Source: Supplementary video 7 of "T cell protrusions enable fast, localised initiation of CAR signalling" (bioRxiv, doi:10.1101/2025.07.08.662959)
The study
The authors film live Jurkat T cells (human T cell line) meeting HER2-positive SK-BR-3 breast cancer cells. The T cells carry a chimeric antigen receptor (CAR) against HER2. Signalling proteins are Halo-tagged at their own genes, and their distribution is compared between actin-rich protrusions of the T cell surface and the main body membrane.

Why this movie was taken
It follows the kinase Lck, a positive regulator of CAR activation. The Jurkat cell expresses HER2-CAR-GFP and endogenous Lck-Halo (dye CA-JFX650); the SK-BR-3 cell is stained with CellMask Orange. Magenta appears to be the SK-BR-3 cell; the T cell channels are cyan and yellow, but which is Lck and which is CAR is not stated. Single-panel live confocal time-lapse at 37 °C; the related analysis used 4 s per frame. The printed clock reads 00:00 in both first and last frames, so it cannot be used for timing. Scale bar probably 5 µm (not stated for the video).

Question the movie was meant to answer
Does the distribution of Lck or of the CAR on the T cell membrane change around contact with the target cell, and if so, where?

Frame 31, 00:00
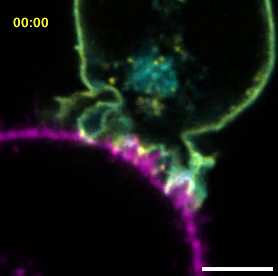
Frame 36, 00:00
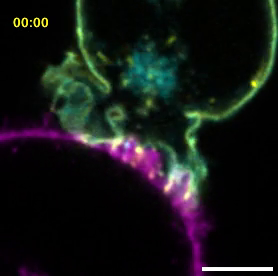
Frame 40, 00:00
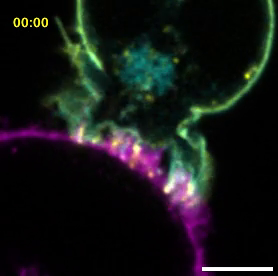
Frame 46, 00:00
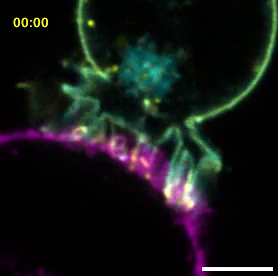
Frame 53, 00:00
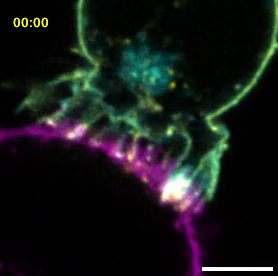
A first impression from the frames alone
CAR-rich, Lck-poor puncta stay with the target while the T cell membrane above them is rebuilt. Seen: several CAR-rich spots with little Lck lie below the visible T cell membrane. One of the deepest can be followed from about frame 33 to frame 53. It drifts by only about 0.5 µm if the scale bar is 5 µm, while the membrane above it lifts into arches, a tent and then columns. It sits at the cytoplasmic-side edge of the CellMask band, not on its T cell side. Known: T cells can leave receptor-bearing microvillus fragments on partner cells, and partner cells can take up engaged receptors. Inference: these spots are mechanically coupled to the target. They could be shed CAR membrane, CAR being taken up by the SK-BR-3 cell, or T cell tips pushed deep between target microvilli. Loss of CAR without Lck within minutes of first touch would matter for CAR down-modulation. One confocal plane cannot show whether they are still connected to the T cell.

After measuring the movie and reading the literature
CAR specks stay as T cell membrane lifts
In one CAR T cell touching one breast cancer cell, a bright receptor speck with little of the kinase Lck stayed on the cancer cell for about two minutes while the T cell membrane above it pulled away; two sister films show receptor specks on stained vesicles inside the cancer cell's outline, but whether they were cut off from the T cell or swallowed was not tested.

What is not tested comes first. No file here can show whether a spot is joined to the T cell out of plane, whether it has been cut off, or whether Lck is absent from spots inside the target. The firm claim rests on one tracked spot in one cell pair.

Seen. One CAR spot appears where a T cell arch touches the target at about frame 28 and can be followed to frame 57. It drifts 0.73 um between frames 33 and 53, partly with the target's own retracting edge. Along the same normal the Lck-bearing T cell membrane rises from about 1 to 4.2 um away, and the space just above the spot falls to near background. In other in-plane directions the T cell is nearer, about 2.2 um at most.

The low Lck is real in the displayed data. Repeated detections of a few fringe spots give a median Lck/CAR of 0.30, against 0.93 for equally bright T cell membrane and 0.82 for the far foothold in magenta. Bleed-through is about 3% and Lck display signal does not fall. CAR enrichment explains part. Some neighbouring spots carry ordinary Lck, and several join T cell columns. The deep spot was the least connected feature in only 4 of 7 frames, so that test does not prove isolation.

Sister movies. CAR puncta below the T cell membrane occur in 3 of 5 opened. In 2 of 5 they sit on CellMask-positive structures inside the target outline: video 1 and video 3. The support is imperfect: some video 1 spots have high CAAX, 2 of 23 distal CellMask spots carried CAR signal at frame 46, early internal features in video 3 contain T cell membrane, and no spot was followed from surface to vesicle. Video 8 shows filaments bridging the gap, which favours living protrusions for early spots.

Reading (inference). CAR-HER2 clusters stay anchored to the target while the T cell membrane is remodelled; some may be taken up. Interdigitated tips with unseen necks are an equal rival for the tracked spot.

The paper displays such puncta in Figs 4A v and 2A vi without discussing them. The nearest opened paper, PMC7614748, shows shed TCR entering targets while Lck stays behind; PMC10749292 shows CAR transfer to tumour cells. What is left is a single early CAR example, on a scale of minutes, worth volumetric imaging with a membrane marker and a pH-sensitive ectodomain tag.

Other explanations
1. T cell tips between target microvilli, still joined by thin or out-of-plane necks. For: paper describes interdigitations; video 8 CAR-rich filaments span the gap; several fringe spots connect in plane. Against: near-background gap above the tracked spot; internal vesicles in 2 of 5 movies. About 0.5 for the tracked spot, the favourite for its neighbours.
2. Lck-poor look from CAR enrichment alone. Constant Lck with 1.5-2x CAR gives about 0.4-0.5; observed 0.16-0.33, and matched foothold 0.82. Explains part; about 0.25 as the whole reason.
3. CellMask bleed-through or Lck bleaching: measured and rejected.
4. Lck at frames 28-30 belongs to the overlapping arch: likely, so no claim that Lck leaves the spot.
5. SK-BR-3 projections indenting the T cell (Supplementary Fig. 4): possible for upper spots and for the early internal features of video 3.
6. Fading at frames 53-58: defocus, acid quenching or dispersal; cannot tell.

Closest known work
Nearest, opened in passages: PMC7614748, TCR shed in ectosomes and endocytosed by targets while Lck stays on the CTL membrane. Same pattern of receptor with target and Lck left behind; differs in TCR not CAR, CTLs, images at 20-60 min, EM proof.
PMC10749292, opened in passages: CAR, HER2 CAR included, transferred to tumour cells through the synapse; frames every 3-5 min and overnight coculture; no Lck in the passages returned.
PMC6128830, PMC10205730 (abstract openings only) and PMC6748831: TCR in microvilli particles or synaptic ectosomes.
Left as new: one HER2-CAR spot, Lck-poor and anchored to the target within about 1.3-3.2 min of first protrusion contact at 4 s sampling, as the T cell membrane recedes. CAR uptake itself is not new. Four searches only; absence from print is not established.

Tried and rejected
Bleed-through (about 3%) and Lck bleaching: rejected. Inward travel of 1.07 um from a fixed circle: rejected as penetration, since the target edge retracted about 0.9 um. Lck loss in place (frames 29-32): rejected as a claim because of arch overlap. In-plane connectivity: not discriminating (deep spot lowest in 4 of 7 frames; other features overlap it), and 'all puncta isolated' is rejected. 'All puncta Lck-poor' is rejected. Truncated-CAR movie: no clean answer. Video 3 scale bar could not be read, so no depths in um are given there.

